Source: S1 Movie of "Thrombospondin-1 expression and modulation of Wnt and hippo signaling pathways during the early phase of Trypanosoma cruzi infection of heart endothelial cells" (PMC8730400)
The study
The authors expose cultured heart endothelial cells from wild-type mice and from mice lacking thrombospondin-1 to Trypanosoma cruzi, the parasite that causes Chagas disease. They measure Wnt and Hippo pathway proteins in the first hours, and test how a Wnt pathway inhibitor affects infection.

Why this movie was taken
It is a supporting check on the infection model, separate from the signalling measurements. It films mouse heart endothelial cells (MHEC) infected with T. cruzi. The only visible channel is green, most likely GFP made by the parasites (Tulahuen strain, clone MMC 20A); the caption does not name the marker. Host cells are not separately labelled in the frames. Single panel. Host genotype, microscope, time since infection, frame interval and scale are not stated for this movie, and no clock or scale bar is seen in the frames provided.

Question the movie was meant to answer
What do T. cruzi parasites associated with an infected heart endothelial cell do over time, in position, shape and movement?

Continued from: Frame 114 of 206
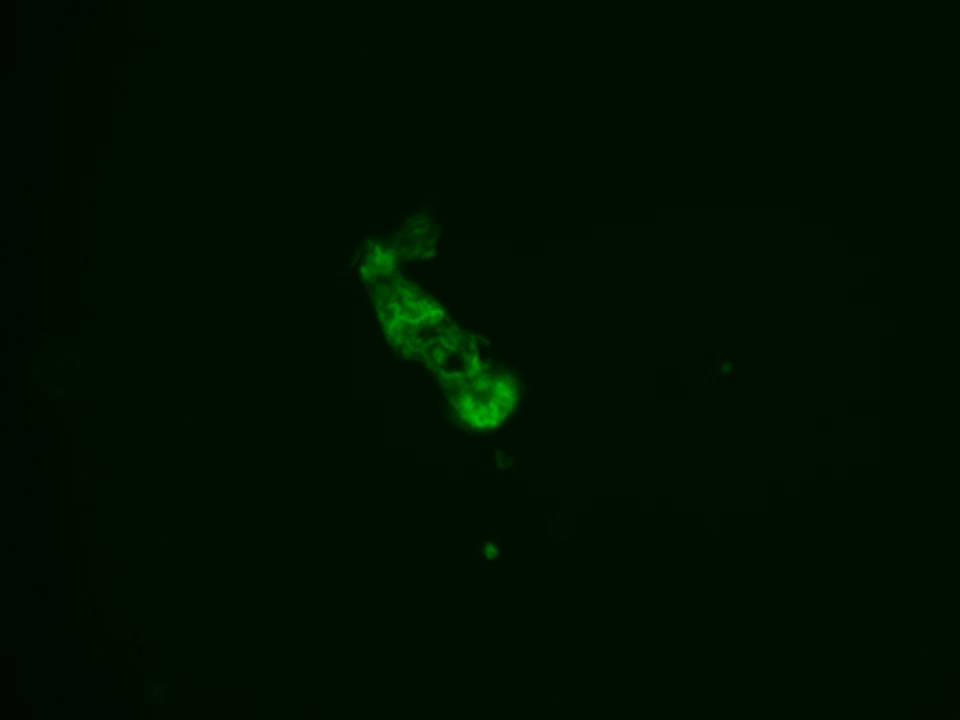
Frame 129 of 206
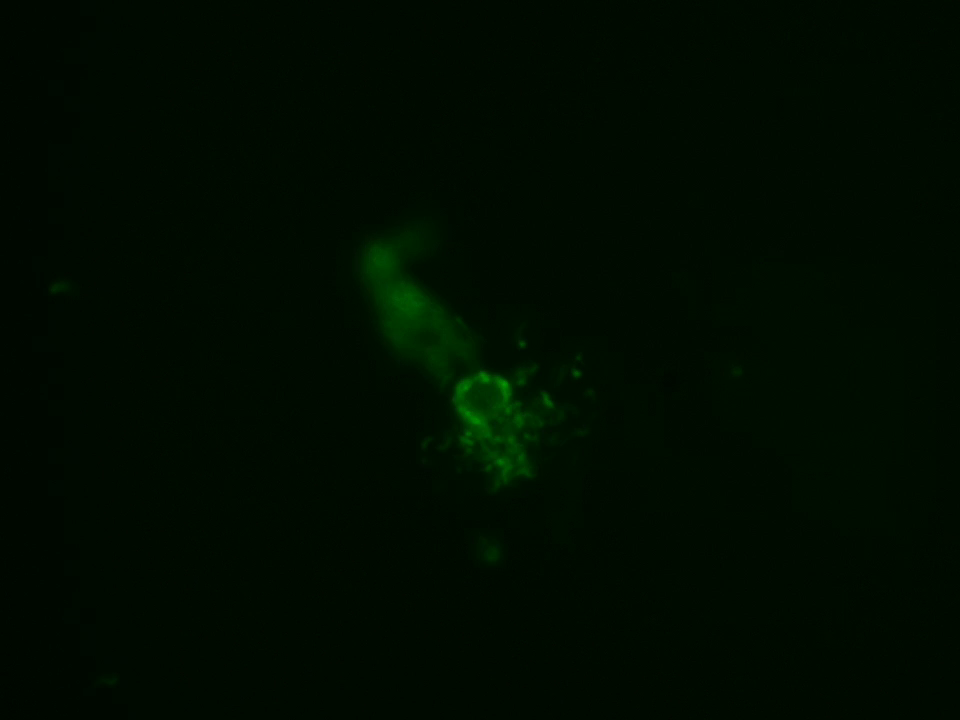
The parasites are now leaving the host, most likely because the plasma membrane has ruptured at the rounded end. That end first becomes a compact, smooth ring, and a faint body or two appears just outside it. One frame later, slender parasites spill from its outer side, where the ring looks open, and spread into a loose cloud of separate short bodies that hides the nearest isolated body. This fits the lytic exit known to end the intracellular cycle. In Vero cells, the membrane stays intact until a sudden rupture, attributed to loss of host actin and the twisting of motile trypomastigotes (PMC8262949); nothing here reports actin or the membrane.

The focal plane also shifts, blurring the rest of the cell, but focus alone poorly explains the cloud: the rounded end loses more than a third of its GFP signal while signal outside the host rises and the total hardly changes.

Release starts abruptly and continues more gradually: about half of this interval's outflow comes in the first two frames, the rest over the next five. The rounded end still keeps a ring around a dim centre, perhaps parasites lining remaining membrane or surrounding a nucleus or vacuole. The blurred body retains much GFP signal, so emptying is incomplete. Faint bodies far away have no traceable origin.

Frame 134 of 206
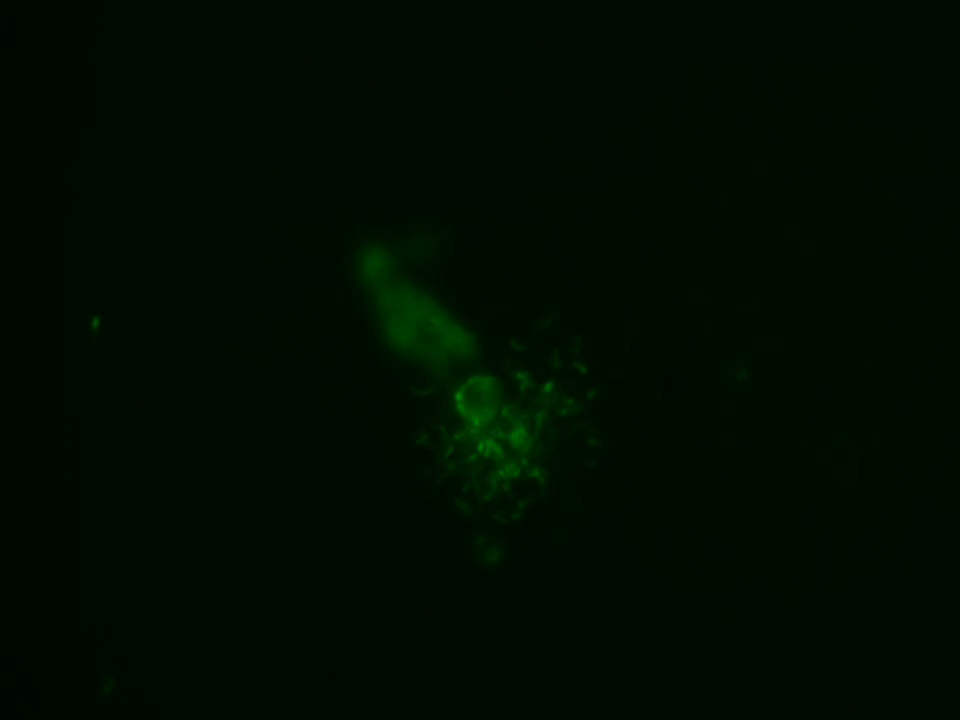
The parasites keep spilling from the rounded end, and the rest of the host is beginning to drain too. The compact cloud loosens into many separate, short curved bodies covering a wider area, as expected of released trypomastigotes. The ring they surround grows dimmer and patchier, leaving a faint round shape. Parasites are probably leaving its rim, and what remains could be a membrane-bound remnant, a vacuole or a nucleus, with residual parasites or leaked GFP giving the haze.

When focus briefly returns to the cell's plane, the broad middle still holds a mesh of slender parasites around the neck's opening, and streaks cross the rounded end. However, the middle has lost about a quarter of its pre-rupture GFP signal and the far lobe about half, while the total stays nearly constant. That points to parasites moving toward the breach rather than bleaching, with the narrow neck perhaps slowing them. The cloud blurs at that depth, so the escaped parasites mostly lie at another level.

The compact isolated body farther out stays put. It sharpens with the host, so it probably lies on the substrate while the swarm moves above. A bright body far off has no traceable origin.

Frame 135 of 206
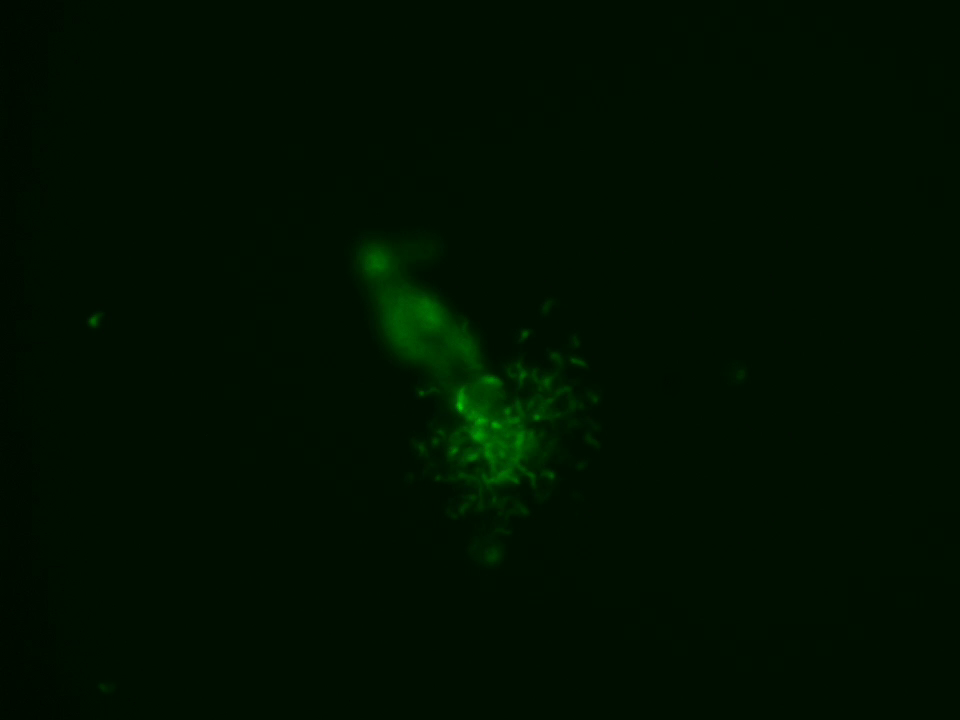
The released parasites have rearranged beside the ruptured end, but the cloud's outer limit has barely advanced in this step. Slender bodies now radiate from a dense tangle just outside the ring, where one frame earlier there were looser clumps, as motile trypomastigotes crowded near a breach might look. The brightness rises by about 1.4-fold in the cloud, the ring and the broad middle alike, so this is an exposure change and gives no sign of a fresh burst. Many parasites probably remain entangled or stuck to host remnants, which would keep the swarm close despite its motility.

The ring is bright along the sides away from the cloud and broken where it faces the tangle, which fits parasites lining a membrane-bound remnant with a local breach. These arcs do not mean that the rim has refilled, because the ring's share of the total GFP signal is unchanged. The broad middle, still blurred, keeps its shape and somewhat more than half of its pre-rupture share of the signal around the neck's opening, so much of the host's load there has yet to leave.

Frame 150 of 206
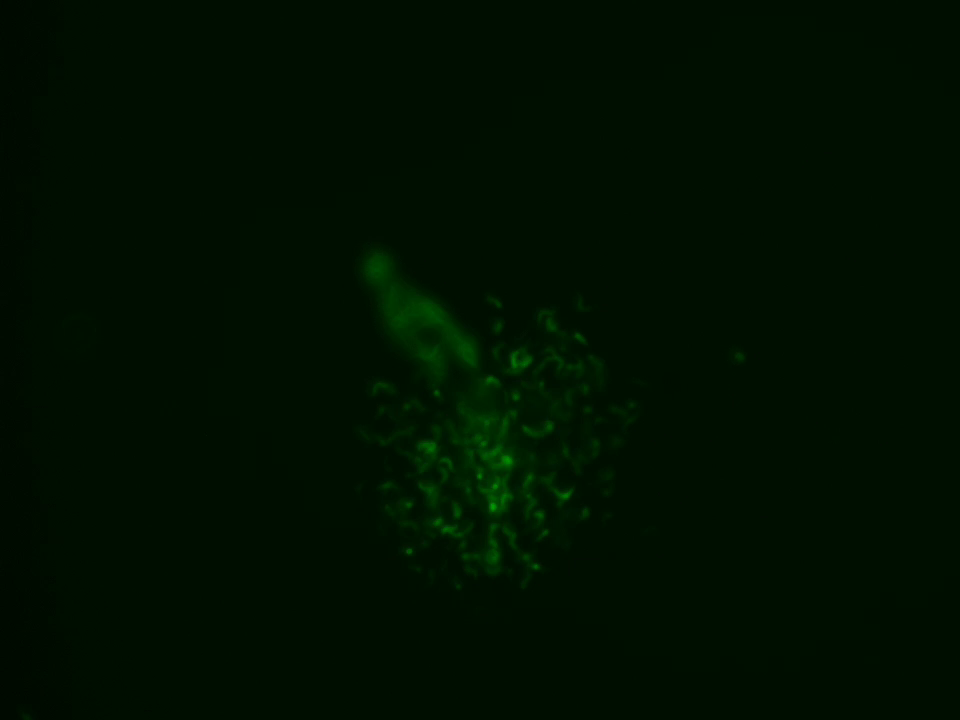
The released parasites keep dispersing from the rounded end, and the whole host is emptying behind them. The tangle beside the breach loosens gradually into separate C-shaped and wavy bodies spread over a wider, roughly round area, with a denser streak still trailing outward from it. Their slender form and changing arrangement suit motile trypomastigotes, but most remain near the host, so their paths probably turn often or they are held by remnants and neighbours.

The ring's bright arcs fade to a faint round shadow while parasites beside it stay sharp, so focus is an unlikely cause and the rounded end is losing its parasites.

The far lobe, the pocket farthest from the breach, collapses. When the host's plane comes into focus it has shrunk from a rounded pocket to a short stump, and later to a thread. Its parasites have probably moved back through the bend, or the emptied host process has retracted. The broad middle still holds a mesh of parasites, but the neck's two strands later end as separate prongs and only loose streaks cross the rounded end. The middle's GFP signal falls by about two fifths while the total falls by only about a tenth, so parasites are probably draining through the neck and bleaching adds little. The compact isolated body farther out hasn't moved away.

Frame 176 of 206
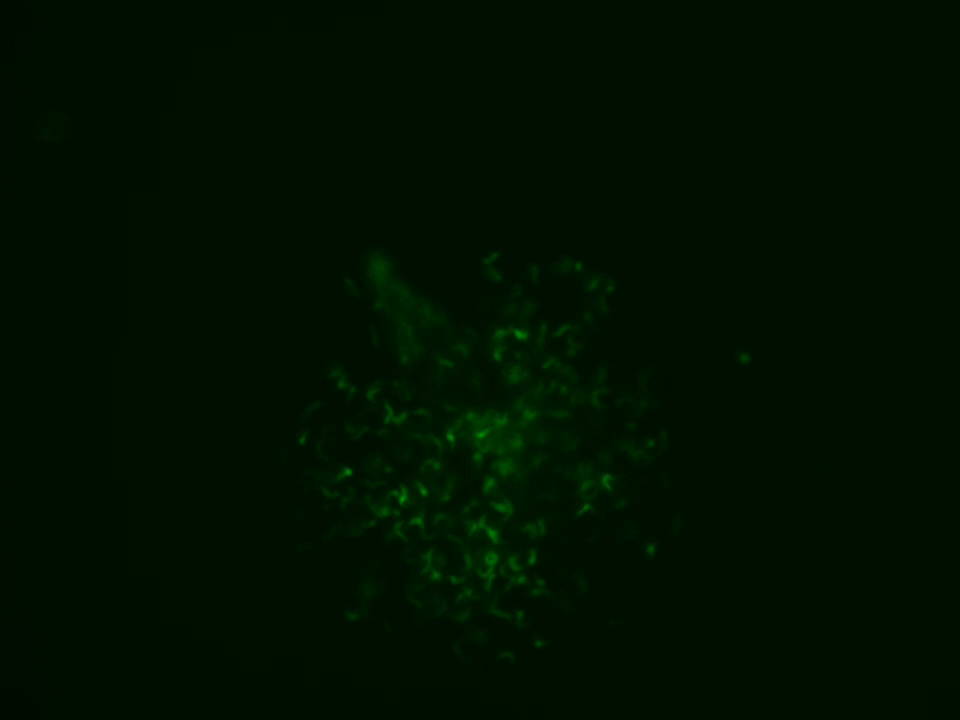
The host is now draining its remaining parasites through the ruptured end. With the host's plane in focus, the broad middle is reduced from a dense mesh to thin, winding strands around the neck's opening. One strand lengthens toward the breach, breaks into short pieces and re-forms, as if parasites leave along a narrow channel in small groups, though none can be followed. When focus returns to the cloud, the blurred body is much dimmer than at the start while free parasites stay bright. The middle's share of all GFP signal roughly halves over this interval, which bleaching alone would not explain and which strengthens the draining idea.

The released parasites spread steadily outward, and separate curved bodies now reach beside the host's flank. They remain slender and keep rearranging, as expected of trypomastigotes. The loose, slowly widening cloud suggests frequent turning or tethering rather than straight escape. Where the rounded end lay, only a diffuse tangle remains, so that compartment has probably collapsed or emptied. The compact isolated body, now surrounded by the swarm, stays rounded and in place.

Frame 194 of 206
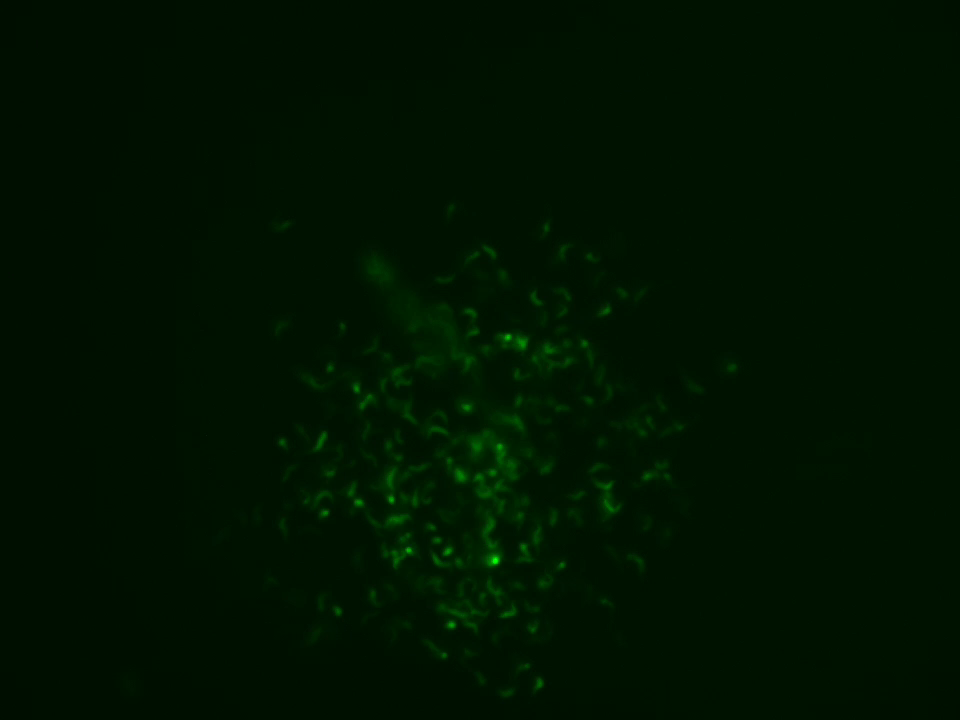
The released parasites continue to disperse while the host drains toward its last few. Their cloud expands slowly, and by the end single curved bodies lie beyond the host's bend, farther out than before. They change place and angle between samples, as motile trypomastigotes would, but most stay near the host. Frequent turning, or sticking to the substrate and host remnants, could explain this, and no single path can be followed.

Whenever the host's plane sharpens, fewer parasites remain: a short winding chain from the bend through the broad middle, later thinner and looped, with a few pieces trailing toward the breach. These may be stragglers lining residual membrane or an emptying channel. A diffuse tangle persists where the rounded end lay, so remnants there probably still hold parasites.

The compact isolated body within the swarm stays in place and sharpens with the host's plane, unlike the slender swimmers around it, so it is probably on the substrate and could be a rounded or dying parasite. The most distant one still wanders around its spot. A curved body appears once far away, with no traceable origin.

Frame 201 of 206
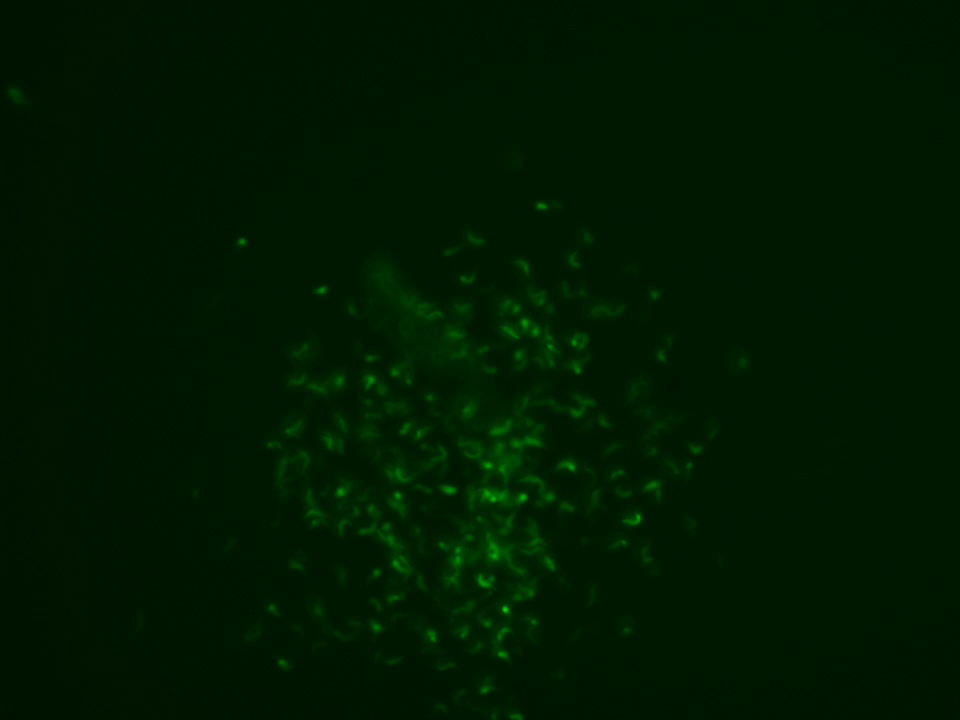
The released parasites are still reshuffling around the spent host, and their cloud keeps widening at about the same slow pace as before. Several single bodies lie just beyond the old bend and host flank, and on the side beyond the breach some now reach the edge of the filmed field, so part of the dispersal can no longer be followed. Most parasites stay nearer the breach, where a dense column of curved parasites persists. Slender forms change place and angle from sample to sample, and some briefly look like compact bright spots or small closed curls. That probably reflects motile trypomastigotes turning end-on or coiling, rather than converting to round amastigotes. Frequent turning or adhesion to host remnants could slow their spread.

The host appears largely spent: when its plane briefly sharpens, only a short patch and trail remain toward the bend, which then blur into haze. This haze is about as extensive at the end as at the start, so draining may have slowed, leaving stragglers or leaked GFP in residual membrane. The final rise in brightness affects the whole field, so it doesn't indicate another burst. The most distant isolated body still only jiggles near its place, and a blurred body appearing far away has no traceable origin.

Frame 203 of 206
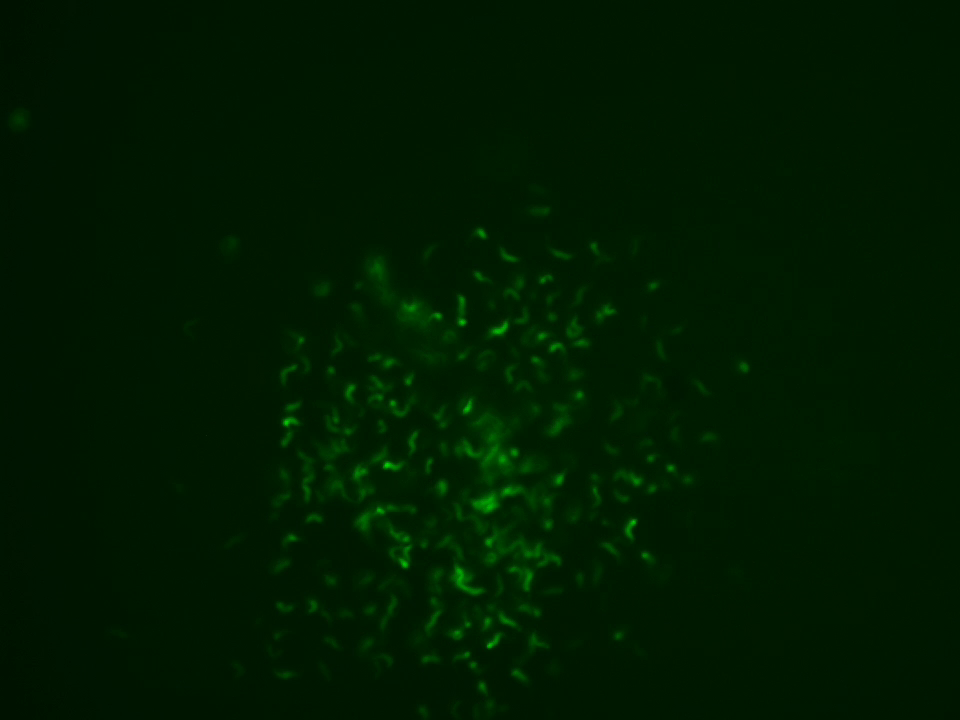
The freed parasites keep changing place and angle around the spent host, and their cloud creeps outward by only a few per cent over these two frames, in keeping with the slow pace seen before. Local turning or adhesion probably still limits how far they get. The compact spots and closed curls of my last note now largely give way to slender C- and S-shaped bodies. This supports trypomastigotes seen coiled or end-on rather than conversion to amastigotes, although sharper focus contributes.

The haze in the old host body first gathers into a compact patch near the bend, then appears as two patches loosely linked toward the breach. Stragglers are therefore probably still shifting within residual membrane, and leaked GFP alone is a weaker explanation than I suggested; the refocusing prevents any count.

Along one flank, parasites end in a rather straight front, perhaps the edge of an unlabelled neighbouring cell. No entry into a new host is seen. The most distant isolated body shifts slightly again, still without clear swimming.

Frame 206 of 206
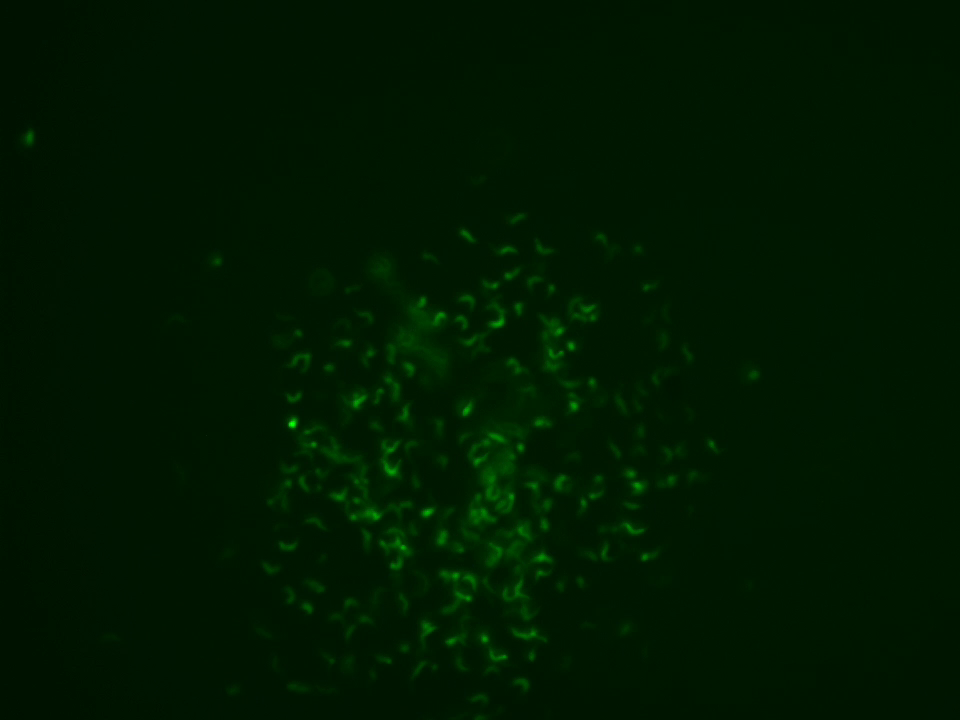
The released parasites keep turning and flexing around the spent host, and their cloud is still creeping outward, so the movie ends with continued motility and slow dispersal. Curved bodies change place and angle throughout. They briefly look like closed loops when focus drops toward the host's plane, then like C and S shapes again, which again argues against conversion to amastigotes.

At that lower plane, the haze near the bend partly resolves into a few curved and looped bodies. This supports stragglers in residual membrane over leaked GFP. Where the rounded end lay, parasites now curl around a hazy core, probably clinging to a host remnant.

The compact isolated body can no longer be told apart with confidence. A bright, lobed patch sharpens at its place in the lower plane, perhaps the same body with swimmers over or attached to it, and is lost among them when focus rises. The most distant one still moves only slightly around its spot. Overall, a confined, motile swarm ruptured its host locally, drained through the breach and spread slowly outward, with some parasites reaching the edge of the filmed field; no new invasion is seen.

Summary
The movie shows the exit stage of *T. cruzi* infection. GFP, presumably made by the parasites, reveals a mass confined by an unlabelled host, probably one heart endothelial cell. In the known cycle, amastigotes multiply in the cytosol, then become flagellated trypomastigotes that leave to infect new cells. From frames 1 to about 120, slender, curved parasites churn inside a nearly fixed outline. They repeatedly rearrange around a hollow in the rounded end and an opening in the neck, which may be organelles, vacuoles or sparsely filled spaces. At about frames 120 to 122 the rounded end is a compact ring with a first faint body outside it, and by frame 123 parasites spill from one side, most likely through a local membrane rupture. In Vero cells such rupture is also sudden, after intense parasite movement inside an intact membrane (PMC8262949). The whole host then drains: the far lobe collapses between frames 132 and 145, and the broad middle is reduced to thin strands by frames 166 to 176. The freed parasites keep bending and turning while their cloud widens slowly and steadily, about 1.6-fold between frames 150 and 206. No frame interval is given, so durations and speeds are unknown.

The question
The movie answers the question partly. In position, parasites stay confined until about frame 120, emerge locally at frame 123 and surround the depleted host by frame 206, some having reached the edge of the field. In shape, they look slender and curved before and after release; C and S forms are clearest once free (frames 150 and 206), and no conversion to amastigotes is seen. In movement, their arrangement changes between neighbouring frames (8 to 11), so they are motile inside the host and outside. Individual paths, speeds, parasite numbers and the membrane itself cannot be resolved, because parasites are crowded, focus shifts and the host is dark. Invasion and division are not shown.

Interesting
1. The host empties from one breach, but not one compartment at a time. By frames 131 to 132 the rounded end has lost nearly half of its pre-rupture GFP signal and the broad middle about a quarter, while the total hardly changes. The far lobe, farthest from the breach, collapses early, before the middle is empty. Parasites may swim back through the cell, or the emptied host process may retract and push them. I am fairly confident of the order, less of the cause. A host membrane dye with fast 3D imaging would test it.

2. The rounded end becomes a compact ring just before the spill at frame 123. Membrane tension, loss of host actin or parasite pushing could precede rupture; in Vero cells, part of an actin cage is missing at the rupture site (PMC8262949). Confidence is low, since nothing here reports membrane or actin. Actin and membrane-permeability markers, with parasite motility acutely inhibited, could separate these.

3. Freed parasites remain motile yet spread only slowly, some around a hazy core (frame 206). The spread shows no clear slowing through the end, though continued release from the host may feed it. Adhesion to remnants or frequent turning could keep parasites close and favour infection of neighbouring cells. I am confident that many linger, unsure why. Sparse two-colour labelling would allow tracking, with gentle flow to test adhesion and labelled neighbours to reveal invasion.

